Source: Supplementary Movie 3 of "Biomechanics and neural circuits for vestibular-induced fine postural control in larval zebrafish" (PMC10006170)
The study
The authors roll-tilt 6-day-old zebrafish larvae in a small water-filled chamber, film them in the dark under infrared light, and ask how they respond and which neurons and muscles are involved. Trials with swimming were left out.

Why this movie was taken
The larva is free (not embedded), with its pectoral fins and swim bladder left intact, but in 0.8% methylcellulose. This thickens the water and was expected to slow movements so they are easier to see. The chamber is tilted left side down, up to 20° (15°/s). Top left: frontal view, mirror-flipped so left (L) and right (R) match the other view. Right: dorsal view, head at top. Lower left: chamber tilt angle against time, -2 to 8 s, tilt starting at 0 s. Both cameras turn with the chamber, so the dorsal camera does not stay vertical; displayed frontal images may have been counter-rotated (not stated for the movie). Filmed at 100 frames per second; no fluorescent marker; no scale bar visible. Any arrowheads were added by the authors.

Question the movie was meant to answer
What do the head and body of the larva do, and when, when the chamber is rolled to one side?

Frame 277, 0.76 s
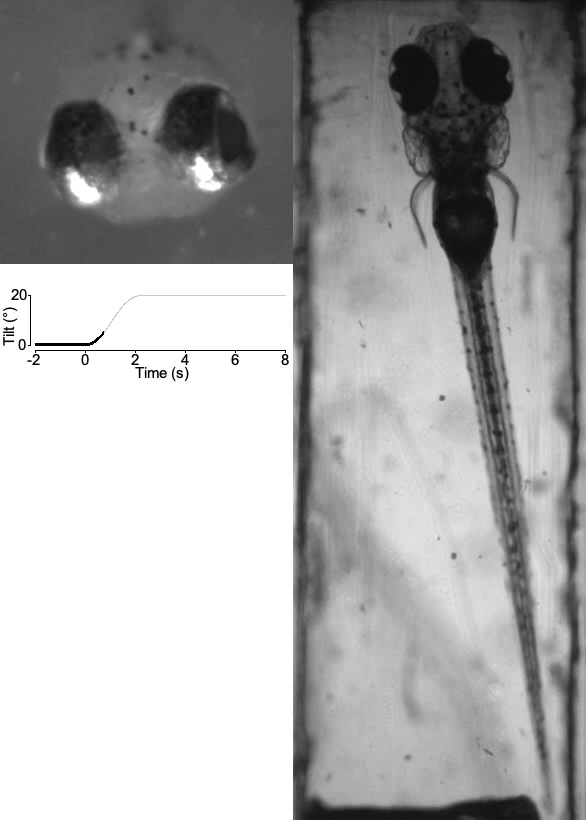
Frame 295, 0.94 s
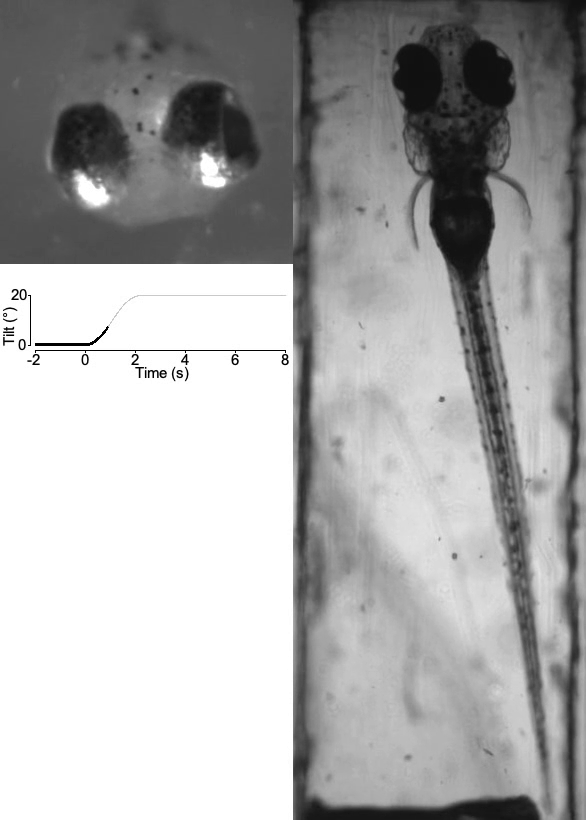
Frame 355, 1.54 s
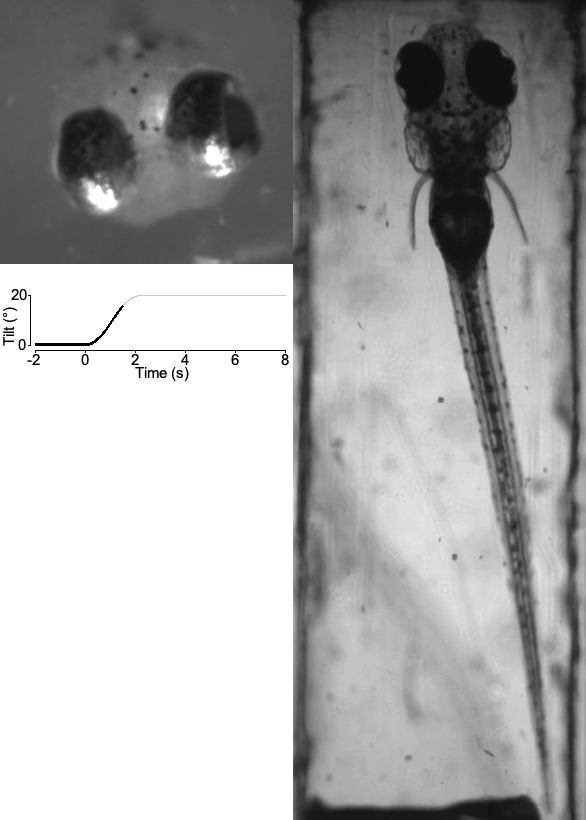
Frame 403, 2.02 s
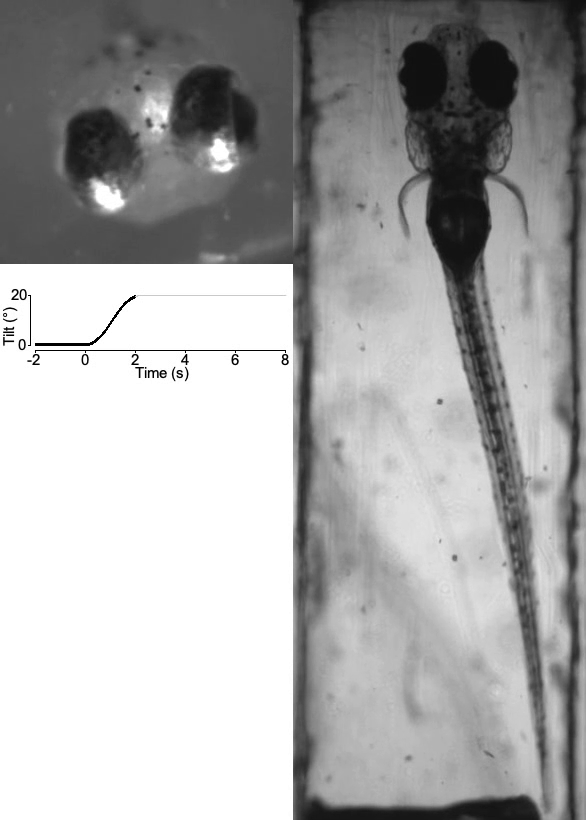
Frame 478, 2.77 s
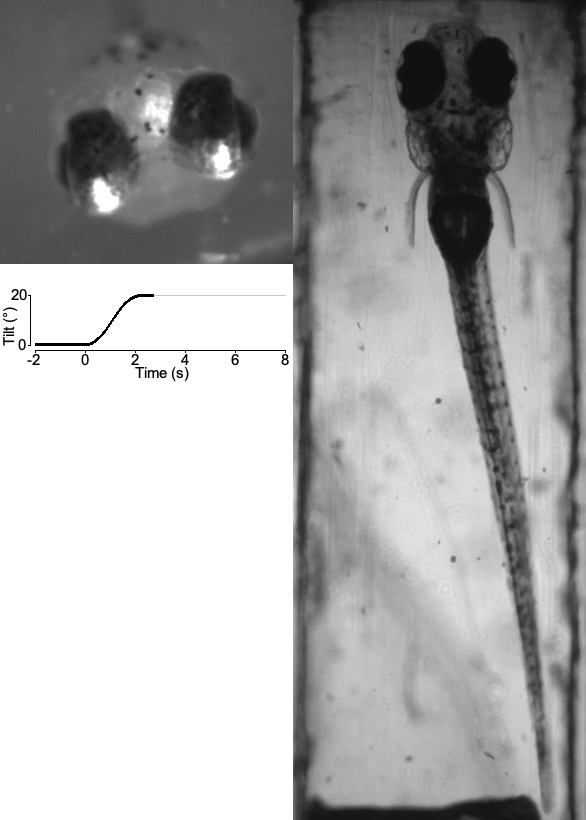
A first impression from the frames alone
One-sided bend toward the ear-up side comes before and accompanies righting without swimming. Frames: while the chamber rolls left side down, the head shifts right, the swim bladder shifts left and the tail tip hardly moves. The bend reaches about 6° by 0.88 s and about 13° at 2.2 s. Head roll then falls from about 20° to about 3° with no tail undulation and no opposite bend. Established physics: moving a buoyant swim bladder toward the ear-down side relative to the body's weight gives a torque in the righting direction. Inference: vestibular drive to ear-up anterior trunk muscle turns a small bend into a buoyancy-based righting reflex, a way to correct roll without thrust or fin force. One trial shows the order of events, not the cause.

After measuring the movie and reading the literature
Tilted larval fish bends, then rights itself
When its chamber is rolled left side down, a baby zebrafish bends slightly toward its raised side near the swim bladder and then rolls back upright without swimming, which the source paper already reports and plots from this same trial.

The key causal test is missing: I found no experiment that blocks the bend in a free fish with an intact swim bladder. The ablation figures opened use head-embedded fish. So the bend is shown and its drive is well tested, but its role in righting is supported rather than proven.

In this one trial, a larva rolled left side down in thickened water bends toward its raised right side near the swim bladder. From a baseline scatter of 0.09°, the bend reaches 5.9° at 0.9 s and 12.9° at 2.2 s, with the eyes about 10 pixels right and the bladder 11 pixels left. Head roll peaks at 20-21° as tilt ends and falls to about 2° by 8 s. There is no tail beat. The bend is smaller, about 7°, if measured against the rear trunk. Late values are unreliable because the upright fish is seen obliquely; the paper cuts its trace for that reason.

I measured the bend in 2 of 4 other movies. With the head embedded it reverses with tilt direction, +18.6° and -14.3°. With the bladder deflated it reaches 8.4° and stays near 8.9°, while head roll climbs from 2.0° to 10.7° at 2 s and 13.1° at 7.9 s without recovery. Two attempts on Movies 1 and 2 failed and disagreed, so they count neither way.

The best account is the vestibular-induced bend reflex with a buoyancy couple. Ear-up posterior hypaxial muscle is more active, and its removal cuts the bend. Some data cut against a simple version: 1 of 6 deflated trials in Fig. 2d rolls back anyway, several of 23 deflated trials are near or below zero at 4 s, and two methylcellulose fish that bend recover only a few degrees. Fins move here and contribute partly: finless fish recover in most trials but less fully. I therefore do not keep 'without fin force'. Passive stability remains a modest rival.

Nothing is new. Fig. 1d,e plots this very trial (21.6° roll, 13.2° bend at 2.1 s), Supplementary Fig. 1k,l draws the opposite head and bladder shifts, and Fig. 2 gives the model. The bend alone was known from otolith trapping (PMC5606998). The first reader correctly reconstructed the paper's main conclusion.

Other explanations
1. Pectoral fins right the fish. For: fins move here and fin removal weakens recovery and removes the overshoot. Against: finless fish recover in most trials; the Movie 5 fish has moving fins and does not right. Sole cause about 0.04; partial contributor about 0.85. 2. Passive stability, with the bladder high in the body, the bend being incidental. For: deflation would also abolish it, and no opened experiment blocks the bend in a free fish. Against: the authors argue the body is not passively stable; intact fish overshoot upright, though fins may explain that. About 0.1. 3. Oblique-view artefact. Against: the peak comes when head roll and chamber tilt nearly match, and the bend is present with the head fixed. About 0.01 for the peak; real for late values. 4. Passive bending by drag or wall contact. For: tail lies near the wall. Against: held bend in static tilt and loss after neuron or muscle ablation. About 0.02.

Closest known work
PMC10006170 (opened): the same trial, bend, righting and mechanism; nothing is left as new. The reader's 'without fin force' goes further than the paper, which allows a partial fin contribution. PMC5606998 (opened by passages): otolith trapping evokes corrective tail bends and eye roll in immobilised larvae; the same reflex type, but no real tilt, righting or buoyancy account. PMC10151581 (not opened; abstract only): vestibular review.

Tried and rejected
Movies 1 and 2: two tracking attempts. Movie 1 gave no usable frames. Movie 2 lost an eye or picked the wrong blob (baseline SD 0.88° and 4.47°; the two attempts disagree in sign near 2 s, -3.6° and +5.6°), so no value is used, for or against. First edge tracker in the main movie jumped between pigment lines and was replaced. Correction to my first report: Movie 5 eye-reflection roll is 10.7° at 2 s and 13.1° at 7.9 s; the 5.6° I gave was the trunk angle column. Searches for follow-up papers found nothing closer.

